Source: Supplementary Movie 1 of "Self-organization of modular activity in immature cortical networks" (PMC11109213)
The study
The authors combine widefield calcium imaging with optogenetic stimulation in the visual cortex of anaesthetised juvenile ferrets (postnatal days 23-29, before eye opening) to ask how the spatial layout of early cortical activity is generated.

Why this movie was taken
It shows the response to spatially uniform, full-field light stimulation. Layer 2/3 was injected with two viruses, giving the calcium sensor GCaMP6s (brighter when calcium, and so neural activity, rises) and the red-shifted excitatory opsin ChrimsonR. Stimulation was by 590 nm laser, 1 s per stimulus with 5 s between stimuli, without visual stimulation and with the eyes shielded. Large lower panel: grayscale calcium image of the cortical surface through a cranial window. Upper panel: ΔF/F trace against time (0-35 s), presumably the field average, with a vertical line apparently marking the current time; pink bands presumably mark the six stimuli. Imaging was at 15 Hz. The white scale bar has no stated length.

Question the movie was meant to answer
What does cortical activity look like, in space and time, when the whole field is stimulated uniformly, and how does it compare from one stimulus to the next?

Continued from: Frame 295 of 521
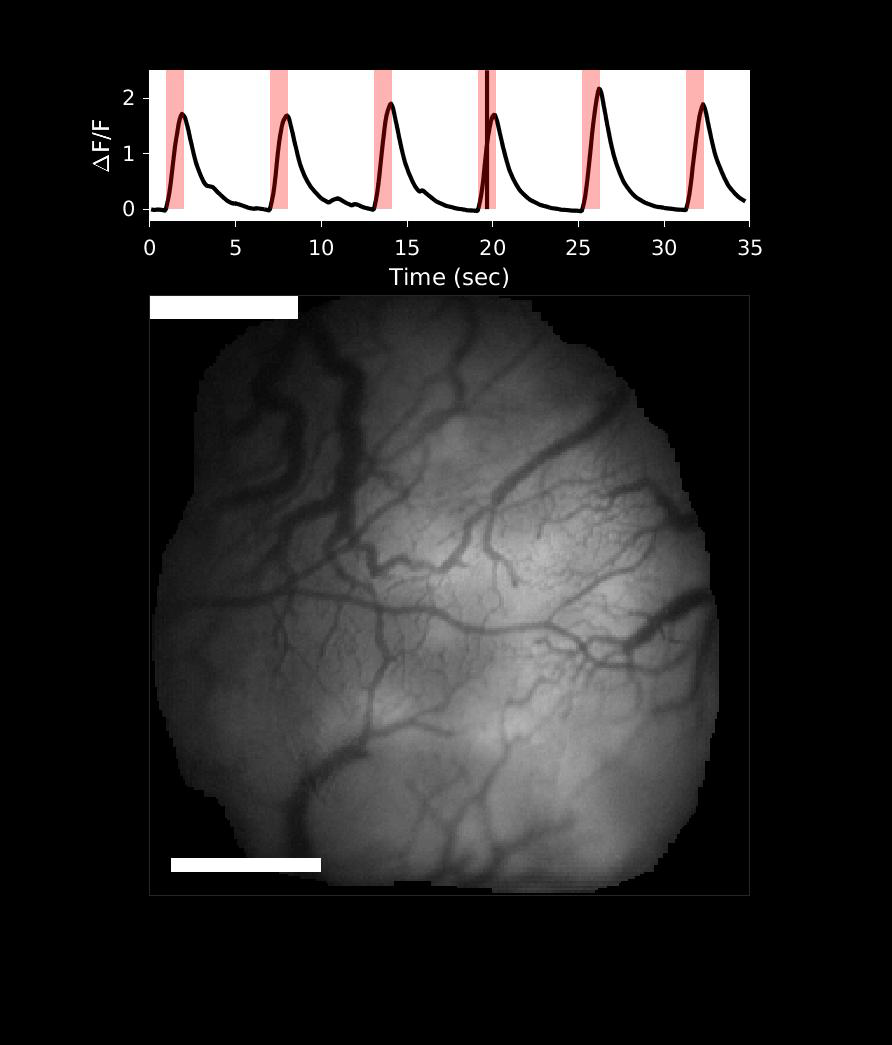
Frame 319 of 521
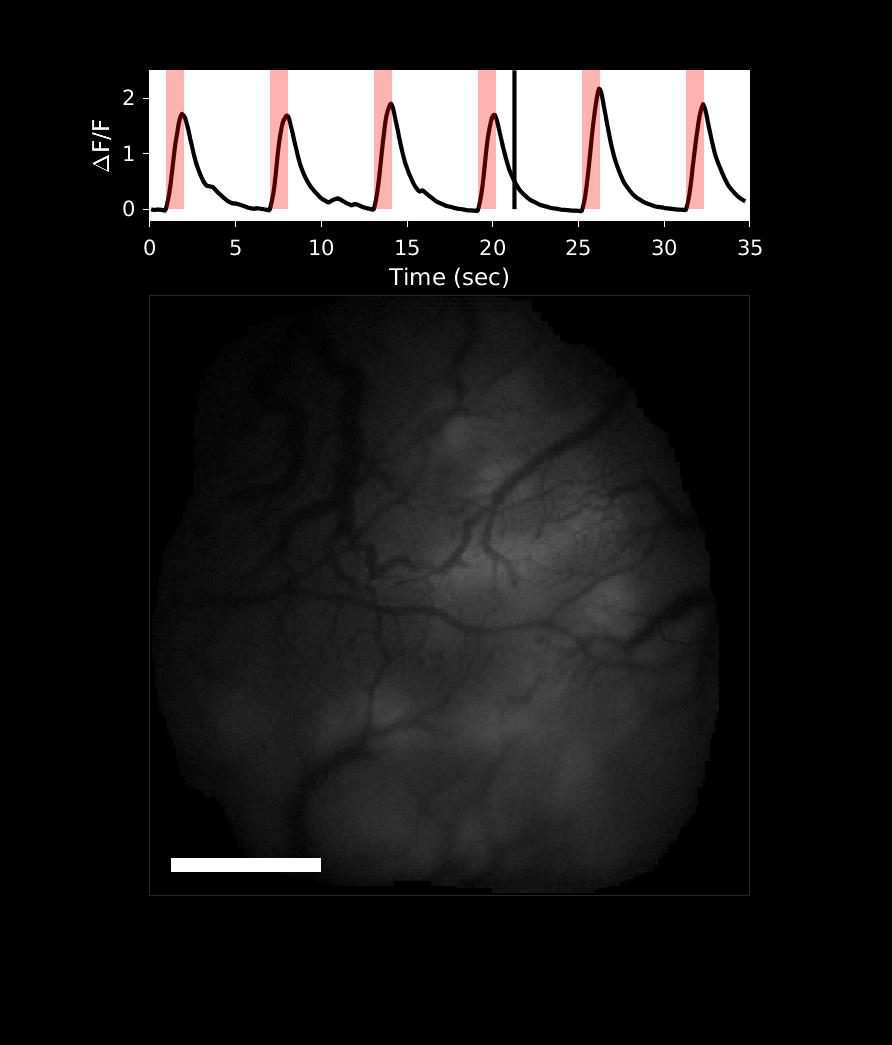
The fourth driven response sharpened into discrete domains, peaked and is now clearing, with no new patch of neurons firing. In the last half-second of light, the mean rose to about 1.7. The central-vessel domain strengthened further, and the rounded patch near the large vessel on the side opposite the lagging flank became as prominent as the lower domain. The lower domain peaked about 0.2 s before light-off and lost a few per cent while the light was still on. Inhibition or spike adaptation probably curbed its firing. Smaller patches above the central vessels, beside the lower vessel and on the flank also stood out, so late recruitment on the flank recurs.

In the 1.1 s since light-off, the mean fell to about 0.5, and calcium dropped at every site. Once the decay was under way all domains lost the same fraction, keeping about 40 per cent over 0.7 s. The central domain and the rounded patch look longer-lived mainly because they carried more calcium when the light went off. The first three pulses were followed by dark events starting 1.1 to 1.5 s after light-off; none has appeared yet.

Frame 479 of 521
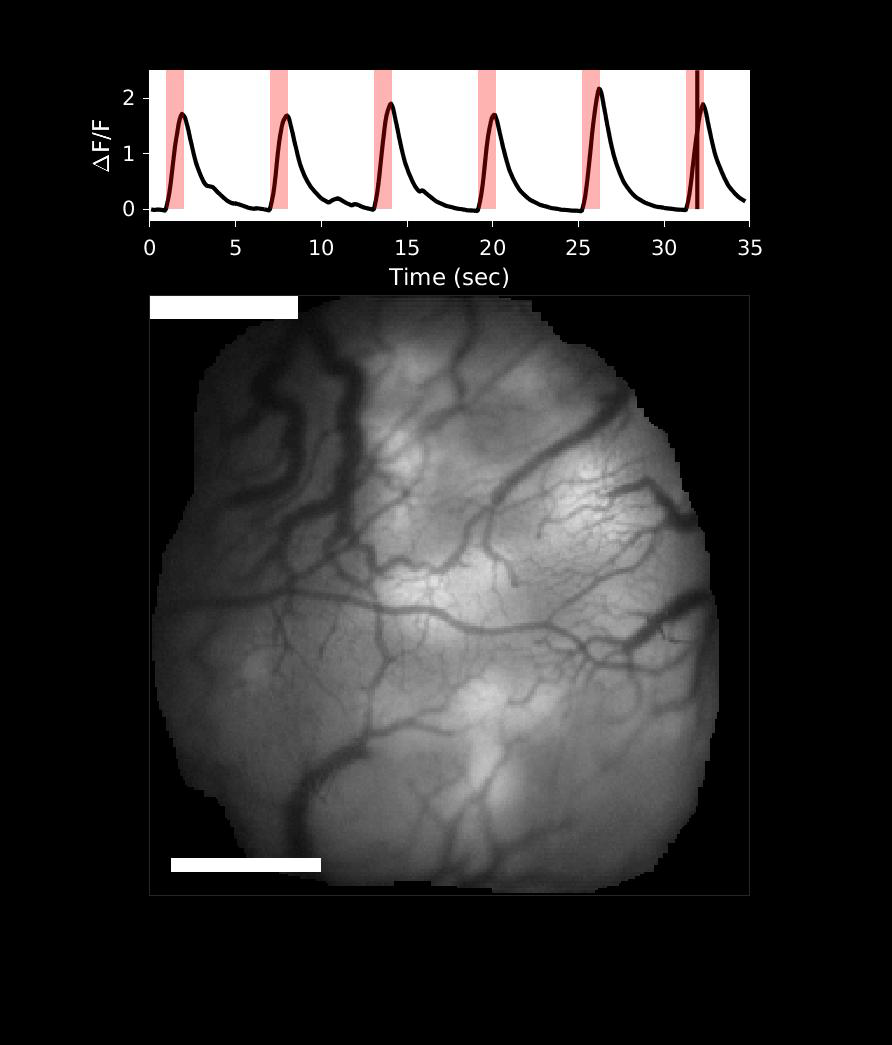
The layer 2/3 network is about 0.7 s into its sixth driven response. After the fourth pulse it fell silent with no dark event, and was then driven by the fifth. That fifth response started slowest, taking about 0.5 s to reach half its height against 0.4 s before, yet grew largest (mean about 2.2), with much of the central and lower domains at the top of the display range. Its layout also changed: neurons beside the large upper vessel became a strong patch, the central domain shifted toward that vessel, and the flank joined last but more strongly than in earlier pulses. Calcium then cleared smoothly. The decline paused slightly at the patch beside the lower vessel 0.6 to 0.8 s after light-off, perhaps a brief burst of firing. Peaks that vary from 1.7 to 2.2 without trending downward argue against cumulative opsin run-down or sensor bleaching, and probably reflect changing network excitability.

Mean ΔF/F is now about 1.35. Domains by the central vessels, along the branched lower domain, toward the edge opposite the lagging flank and beside the large upper vessel stand out, a layout closer to the fifth response than to the first four. The flank lags again. The patch beside the lower vessel, prominent in the third to fifth responses, has less than half its earlier contrast. Fixed expression alone would not readily weaken a hot spot. More likely, stable biases set where domains tend to form, while recurrent competition and ongoing state choose among them.

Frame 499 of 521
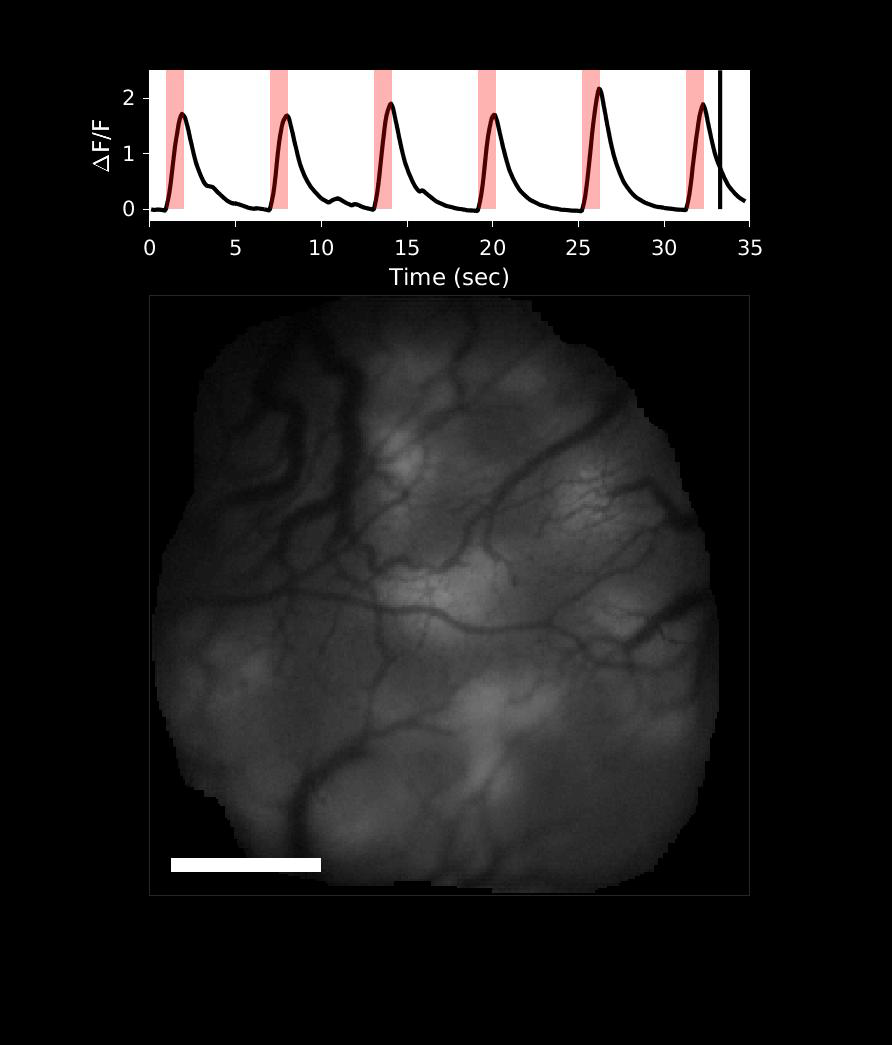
The layer 2/3 network completed its sixth driven response and, while clearing calcium, has fired a small new event in the dark. In the last 0.4 s of light, the mean rose to about 1.9 as the central-vessel and branched lower domains intensified in place. Neurons on the lagging flank joined late again, forming a small cluster of patches, and a rounded patch below the lower vessel brightened just as the light ended.

About 0.7 s after light-off, neurons on both sides of that vessel near the window's lower edge became active again: over about 0.3 s calcium on the edge side rose by roughly a third, and the rounded patch stopped fading, while the mean fell by a quarter. This is new spiking at nearly the same site that fired after the first pulse, now earlier and much weaker, too small to show in the average trace. A circuit there seems prone to fire once the drive ends, which suits either rebound or a frequently active spontaneous module.

The rounded patch is not the hot spot seen on the vessel's other side in the third to fifth responses; that one stays weak here. Its low prominence therefore stands as evidence that driven patterns change. Elsewhere every site has dimmed at about the same fractional rate (mean near 0.77), so the domains stay distinct.

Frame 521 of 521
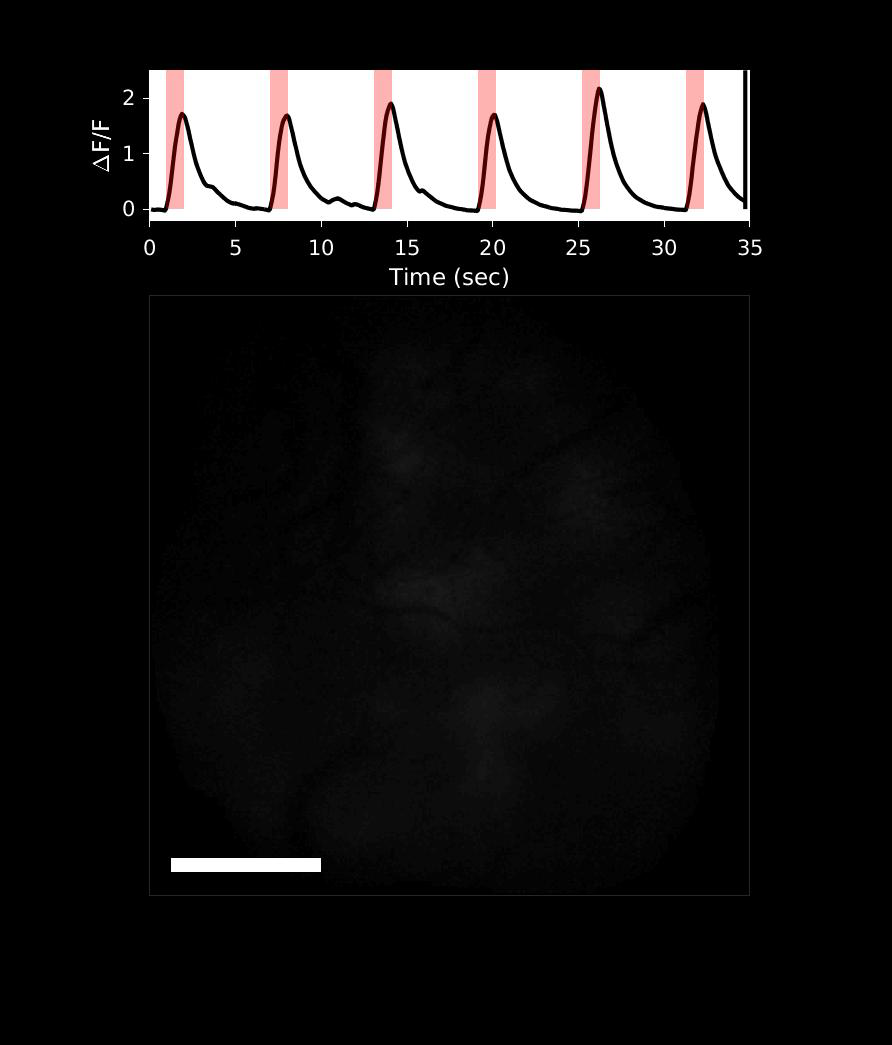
The layer 2/3 network is returning to rest after its last pulse, with no new patch of neurons firing. Calcium fell at every site over about 1.5 s, taking mean ΔF/F from about 0.75 to 0.15. The decline is smooth and slowing, roughly exponential with a time constant near 0.9 s, as expected if little spiking remains and the signal mostly follows calcium clearance and GCaMP6s kinetics. The domains faded where they stood. Faint traces of the central, lower and large-vessel domains remain, probably because they held the most calcium. The recording stops about 2.4 s after light-off, too early to exclude a late event like those after the first two pulses.

Across the movie, uniform light repeatedly evoked patchy activity with a recurring coarse layout but variable amplitude, timing and patch prominence. That fits recurrent circuits shaping broad drive around stable biases. Uneven expression probably contributes, and this movie alone cannot separate the two.

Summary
Uniform light opens ChrimsonR in layer 2/3 neurons, and their spiking admits calcium, which GCaMP6s reports. Recurrent excitation and inhibition probably shape that broad drive into domains. The network was silent at first, then answered each of six pulses (starting near 1, 7, 13, 19, 25 and 31 s) with calcium rising across nearly the whole window to a mean ΔF/F of 1.7-2.2. A coarse bias was present within about 0.3 s of light-on and sharpened as the signal grew, mostly in place, without a travelling wave. After light-off, calcium cleared over several seconds at nearly the same fractional rate in every domain. Separate patches also fired in the dark: 1.2 and 2.9 s after the first pulse, 1.1, 2.3 and 3.8 s after the second, 1.5 s after the third, and weakly 0.7 s after the sixth. None appeared after the fourth, and at most a slight one after the fifth. The cortex was nearly quiet when the recording ended (34.7 s).

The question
Uniform stimulation evoked widespread activity that broke into domains about half a scale bar from their nearest neighbours. With large-scale gradients and vessels removed, patterns shortly after light-off correlated at 0.68-0.79 among pulses one to four and 0.72 between five and six, but only 0.38-0.45 between pulse six and the first four. Central and lower domains recurred and one flank was always weaker and usually late, while patch prominence, timing and amplitude varied. About 1 s after light-off, lower patches dominated after pulse three (frame 227), whereas the central-vessel domain and a patch near the opposite large vessel dominated after pulse four (frame 319). The movie answers the space-time question clearly and shows that responses are similar but not identical. It cannot separate circuit structure from uneven opsin or sensor expression, and the brightest cores reached the display limit.

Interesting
1. Patches fired after light-off following pulses one, two, three and six, the lower-edge site repeatedly. They could be spontaneous events or rebound released by fading inhibition. The first two pulses' dark patches lay mostly outside the driven pattern; the third's fell on its lower core. I am confident they are new spiking, unsure of the cause. Compare their timing with light-free recordings and randomise pulse intervals.

2. Domains were recruited in sequence: in pulses one, three, five and six the flank reached half its height 0.1-0.2 s after the field average, an upper patch surged at the end of pulse two, and the lower domain peaked before light-off in pulse four. This could reflect competition through inhibition, lateral excitation or adaptation. I am moderately confident in the timing, less in the mechanism. Record spikes at early and late sites, vary light power, and weaken inhibition pharmacologically.

3. The driven layout shifted between pulses four and six: a patch by the large upper vessel grew strong, the lower-vessel patch weakened, and pulse five started slowest yet gave the largest response. Ongoing state may select among favoured patterns; spontaneous activity before eye opening also draws on repeated motifs [PMC12160389]. I am fairly confident of the variation, but six pulses cannot establish its cause. Run many repeats, relate each pattern to preceding activity and anaesthetic depth, and map expression in the same tissue.

